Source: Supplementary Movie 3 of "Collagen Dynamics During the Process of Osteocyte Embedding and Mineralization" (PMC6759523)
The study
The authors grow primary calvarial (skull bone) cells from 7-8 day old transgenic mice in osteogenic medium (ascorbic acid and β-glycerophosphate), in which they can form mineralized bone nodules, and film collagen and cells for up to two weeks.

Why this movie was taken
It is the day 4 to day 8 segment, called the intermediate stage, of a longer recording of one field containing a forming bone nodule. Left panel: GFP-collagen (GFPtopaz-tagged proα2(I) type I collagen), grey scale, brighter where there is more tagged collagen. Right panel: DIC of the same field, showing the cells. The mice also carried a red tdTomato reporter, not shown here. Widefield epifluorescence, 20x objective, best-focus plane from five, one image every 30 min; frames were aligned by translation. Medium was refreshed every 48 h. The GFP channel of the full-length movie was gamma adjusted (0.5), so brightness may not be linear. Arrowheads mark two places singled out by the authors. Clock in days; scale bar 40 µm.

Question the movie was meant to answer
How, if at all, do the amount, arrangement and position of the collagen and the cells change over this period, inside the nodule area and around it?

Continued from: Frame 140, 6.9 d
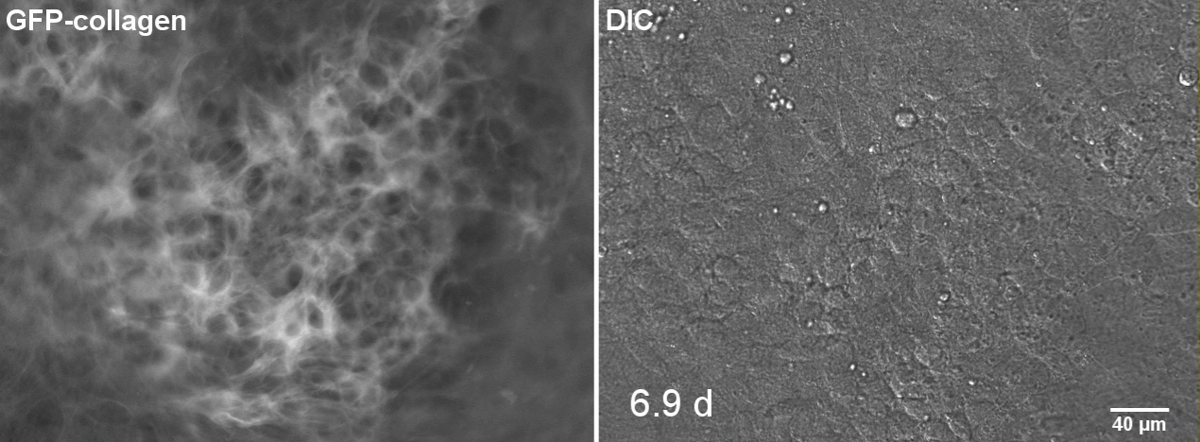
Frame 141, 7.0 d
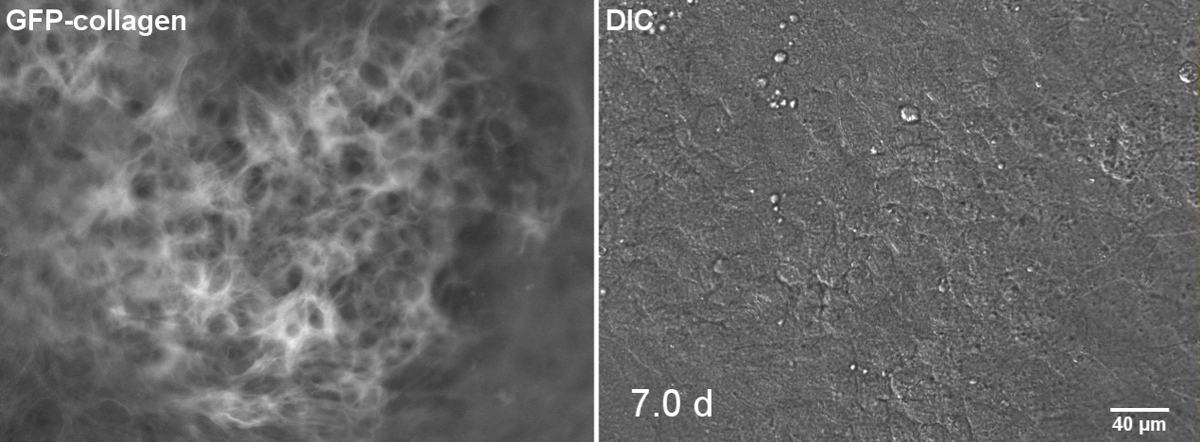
The nodule holds its collagen scaffold steady for another half hour, and I see no remodelling beyond slight changes in sharpness and brightness. The paired arrowhead spaces, the larger dark space just inside them, the flank star and the fine strands crossing the wider space above it keep their shapes and spacing. Coordinated stability among neighbouring spaces is consistent with a network in which tension and anchorage are balanced, though half an hour is a weak test. Slow secretion or exchange of collagen could still be going on below what this signal reveals.

On the surface, the refractile body near the centre shrinks back to a compact, bright form, so its earlier broadening was not a lasting swelling; condensation of a dying cell is plausible, but division is not shown. The vesicle cluster beyond the upper core persists as a few beads, so its remnants adhere rather than fully dispersing. Flat cell outlines become slightly clearer over the lower centre, probably spread cells or a small focus change, without deforming the bundles.

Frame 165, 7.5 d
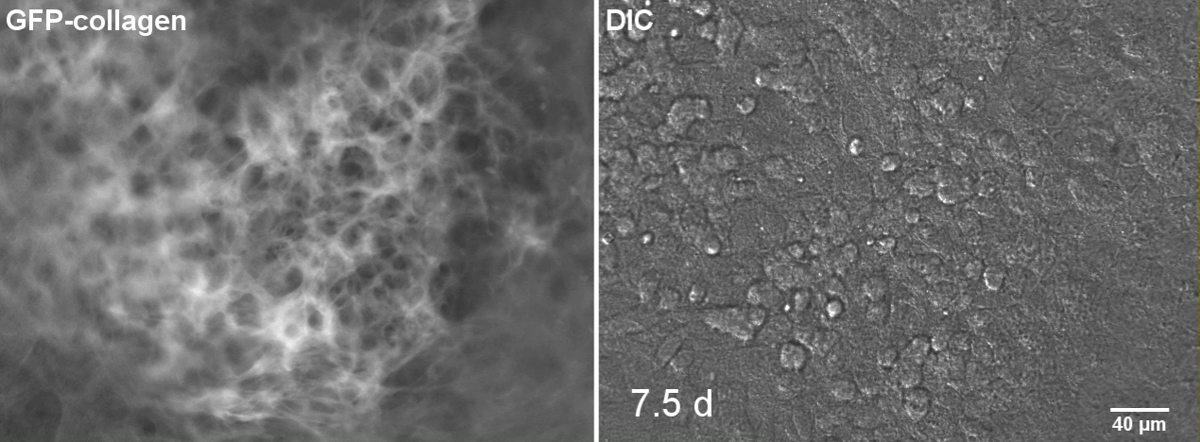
The nodule regains a rounded, cobblestone surface layer while its collagen scaffold keeps the same plan and its walls grow denser. Outlines begin to swell over the lower centre by about 7.1 d, multiply through 7.3 d, and by 7.5 d form bulging singles and clusters across the nodule, while the layer beyond the mesh stays flat. This gradual recovery suggests that many spread cells persisted and rounded up again, perhaps with migration or proliferation adding others, though no divisions are visible. Focus may contribute. It also weakens my earlier reading of the mass disappearances as mainly dead cells washing away; some cells may simply have flattened. The vesicle beads are no longer recognizable, and the central refractile body cannot be told from its new neighbours.

The larger collagen spaces and the strands crossing one of them move by at most 1–2 µm, so the returning cells do not visibly pull the network. Collagen rises further above its surroundings, and on the crisp side walls sharpen around smaller rounded spaces, giving a honeycomb; assembly there is more likely than focus alone. On the opposite broad side the mesh blurs into haze, perhaps because the nodule thickens or tilts out of focus.

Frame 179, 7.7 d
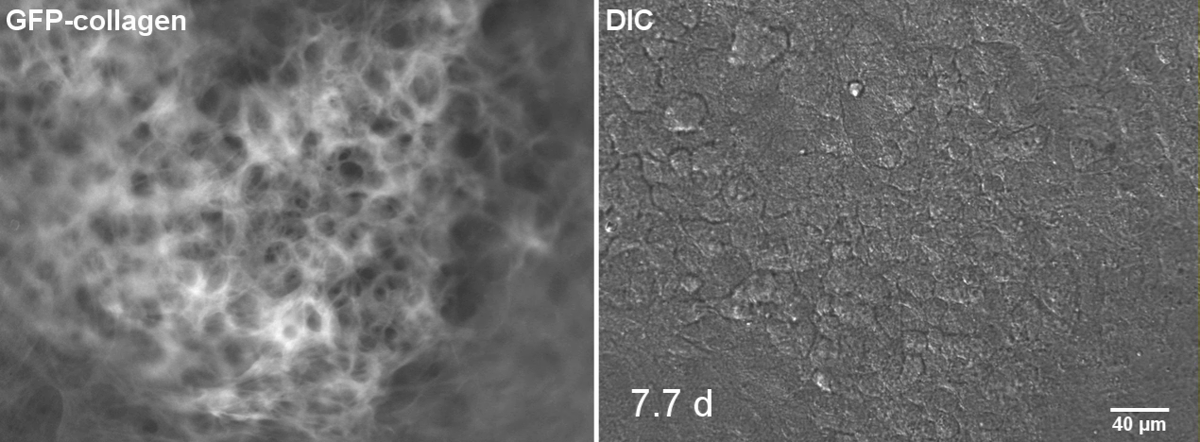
The nodule's surface cells flatten into a continuous pavement over roughly seven hours, while the collagen scaffold holds its plan. Bulging singles and clusters lose relief progressively, and winding borders appear between broad, low neighbours, as expected if cells spread and adhere to one another. One cell on the flank changes from a curved, lobed form to a broader, rounder one while staying in place. A cell group below it elongates, compacts and then spreads. This gradual course favours respreading over washing away, although some smaller refractile bodies disappear and could have detached or died.

The bright collagen wall around the paired spaces, the neighbouring cell-sized spaces and the star-shaped focus all persist with shifts of about a micrometre, so this spreading produces no resolvable pull on the network. Collagen brightness over the surroundings also stops rising, the first sign that deposition is levelling off. On the previously hazy side, spaces become distinct late in the interval although mean brightness hardly changes, which points to a different focal depth. The blur at 7.5 d was therefore probably out-of-focus mesh and is not by itself a sign of new matrix.

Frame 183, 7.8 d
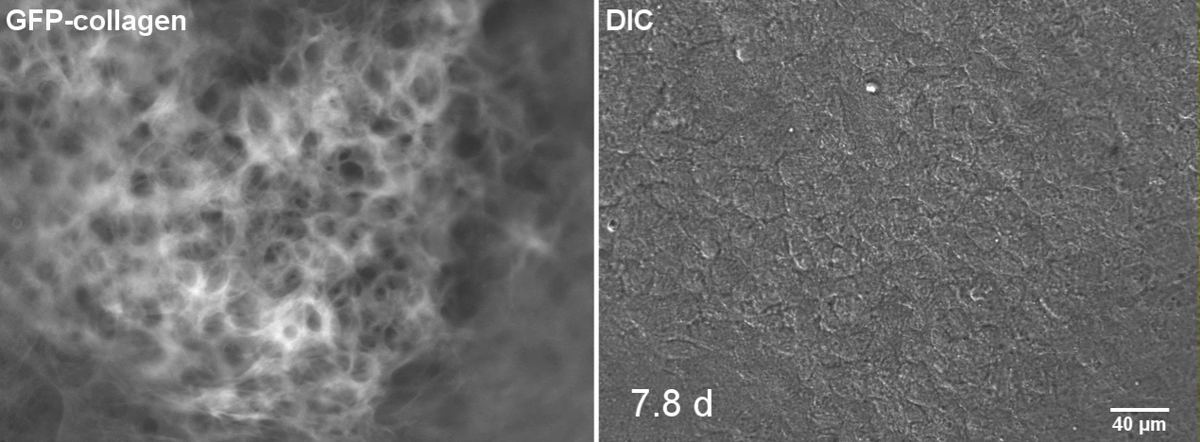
The nodule's surface cells finish flattening over about two hours, while the collagen beneath keeps its arrangement. Broad lumps on the flank lose relief step by step, the group below them breaks into low outlines and merges into the layer, and the winding borders fade to a fine texture. This gradual course, with a few refractile bodies still present, fits cells spreading thin better than washing away, although a DIC focus change could exaggerate it. A similar gradual flattening came near 5.9 d. Both came about a day after an abrupt loss that probably marked a medium change, so the cells may be rounding up and then respreading as a delayed response to feeding, though two repeats cannot establish that.

One small round body drifts about 10 µm over the upper nodule, suggesting a loosely attached or crawling cell, or debris.

The bright ring, the converging strands beside it and the fine fibres crossing neighbouring spaces stay in register, so spreading exerts no resolvable pull. The spaces are neither filling nor closing on this timescale, and any secretion is too slow to see.

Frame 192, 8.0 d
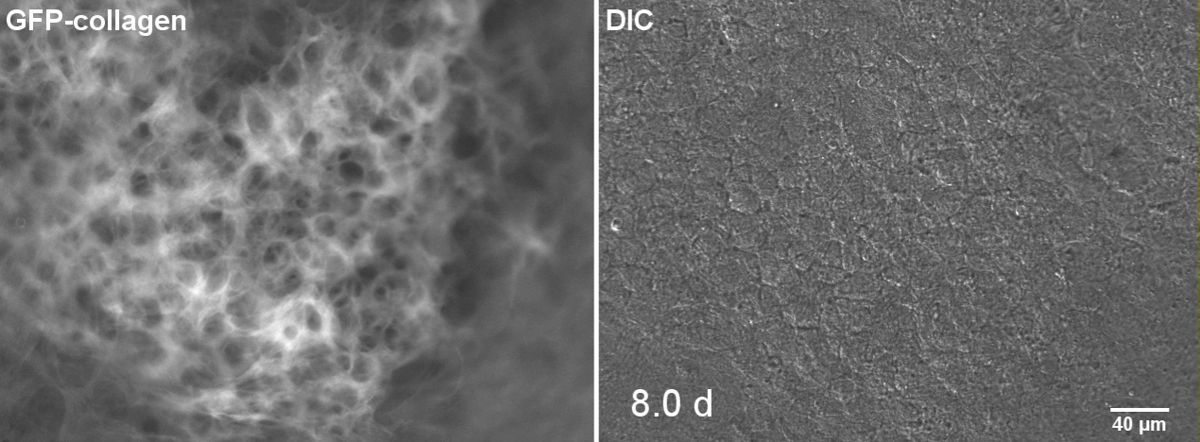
The nodule ends this stage with its collagen scaffold locked in place while a thin, living cell layer keeps shifting over it. Over about four hours the bright ring, the cell-sized spaces around it and the star-shaped focus outside the mesh all stay in register, with no clear filling, closing or new strands. Anchorage and cross-linking probably hold the network, and any secretion remains below what this signal resolves.

The surface cells stay flat, but their fine borders redraw from one half hour to the next, and a few low polygonal outlines become clearer near the centre by 8.0 d. Spread cells adjusting their contacts would explain this, though small focus changes could contribute.

The small round body wanders roughly 20 µm, partly back again, then turns from compact and bright to lobed and granular, fades and is gone. A loosely attached dying cell breaking up and detaching is now likelier than a crawling cell. The matrix beneath shows no response.

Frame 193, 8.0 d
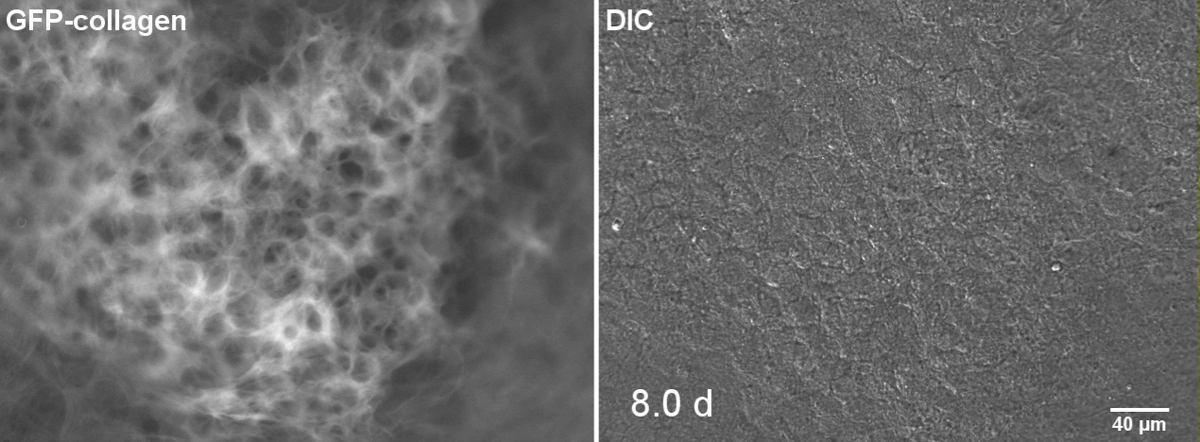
The nodule holds its collagen scaffold unchanged over this last short step, which is within the clock's rounding. The bright ring, the spaces around it, the bundles converging beside it and the outlying star-shaped focus all keep their places. Fine strands inside a few spaces look slightly different, but no more than a small focus change would explain, so neither new assembly nor cell traction can be read from them.

The surface cells lose the low polygonal outlines noted near the centre, leaving a finely granular layer. Those outlines were therefore transient, from brief changes in cell relief or focus, and not the start of renewed rounding. At the nodule's flank, a compact refractile body is now distinct where only a faint irregular speck lay nearby, and another at the opposite edge becomes more compact. Rounding or condensation of loosely attached cells is possible, but neither division nor death is shown, and the collagen nearby does not respond.

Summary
Osteoblasts secrete type I collagen, which assembles into bundles around cell-sized spaces, some probably future lacunae. At 4.0 d the tagged mesh was a patch under 200 µm long. From 4.5 to 5.6 d the margins gained strands, and from 4.9 to 6.0 d the network also stretched outward by about 4–5%, carrying the arrowhead bundles with it. Collagen then kept accumulating on a nearly fixed plan, most clearly from 6.1 to 6.9 d, while the mesh drew back by roughly 2%. Brightness levelled off after about 7.5 d. By 8.0 d thick walls enclose many rounded spaces in a honeycomb, and the early bright core no longer stands out. Stability over hours therefore coexists with growth, stretch and slight compaction over days.

Surface cells were far more changeable. Rounded cells vanished abruptly at 4.8 and 6.9 d, probably at medium changes, and flattened gradually around 5.8 and 7.7 d. Some probably died after blebbing; many probably respread. The collagen barely responded to these episodes, so it is probably held by cross-links, attachments or unseen embedded cells.

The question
The movie answers much of it. Tagged collagen becomes more extensive and denser inside the nodule (4.0, 5.3, 6.6, 7.5 d) and rises far less around it, although gamma adjustment, focus and background prevent measuring a true amount. The textured network grows from under a fifth to about four fifths of the field. Its arrangement changes from a small mesh of branching bundles to a broad honeycomb. Its position changes by outward stretch until 6.0 d, then slight contraction. Around the nodule, collagen stays hazier and sparser, though a small star-shaped focus forms outside one margin by 6.6 d. Cells change position and shape throughout, most plainly at 5.3, 6.8 and 7.5 d. The movie does not show which cells move collagen, whether spaces contain cells, embedding itself, or mineral. In the same paper's Supplementary Movie 9, Dmp1-Cre/tdTomato cells lie in a similar collagen mesh, some within its dark spaces, and remain there after the DIC layer has flattened, so a flat DIC image does not mean the cells are gone.

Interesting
1. Surface cells round up for about 15 hours after each probable medium change, then flatten over the next several. Feeding itself could drive this, or it could reset circadian clocks. Confidence is low: there are two cycles, and the recording has small brightness or focus steps about once a day. Test by shifting feeding times, imaging full z-stacks with a membrane marker, and adding a PER2 clock reporter.

2. The mesh stretches outward until about 6.0 d, then contracts from about 6.4 d while still gaining collagen. Cells may switch from spreading the matrix to compacting it, consistent with the contraction from 6.3 d that the authors describe in Supplementary Movie 7. I am fairly confident of the motion, not its cause; doming of the nodule could contribute. Test with z-stacks, fiducial beads and myosin inhibition during each phase.

3. At the arrowheads, a hooked bundle becomes a thick wall around two neighbouring spaces, about 9 and 11 µm across, the first enclosed by about 5.8 d and both still present at 8.0 d. Each may hold one cell building or compacting its lacuna wall. Confidence is high for the shape change, low for the mechanism. Test by overlaying the tdTomato channel, confocal imaging, and photobleaching to separate new from moved collagen.

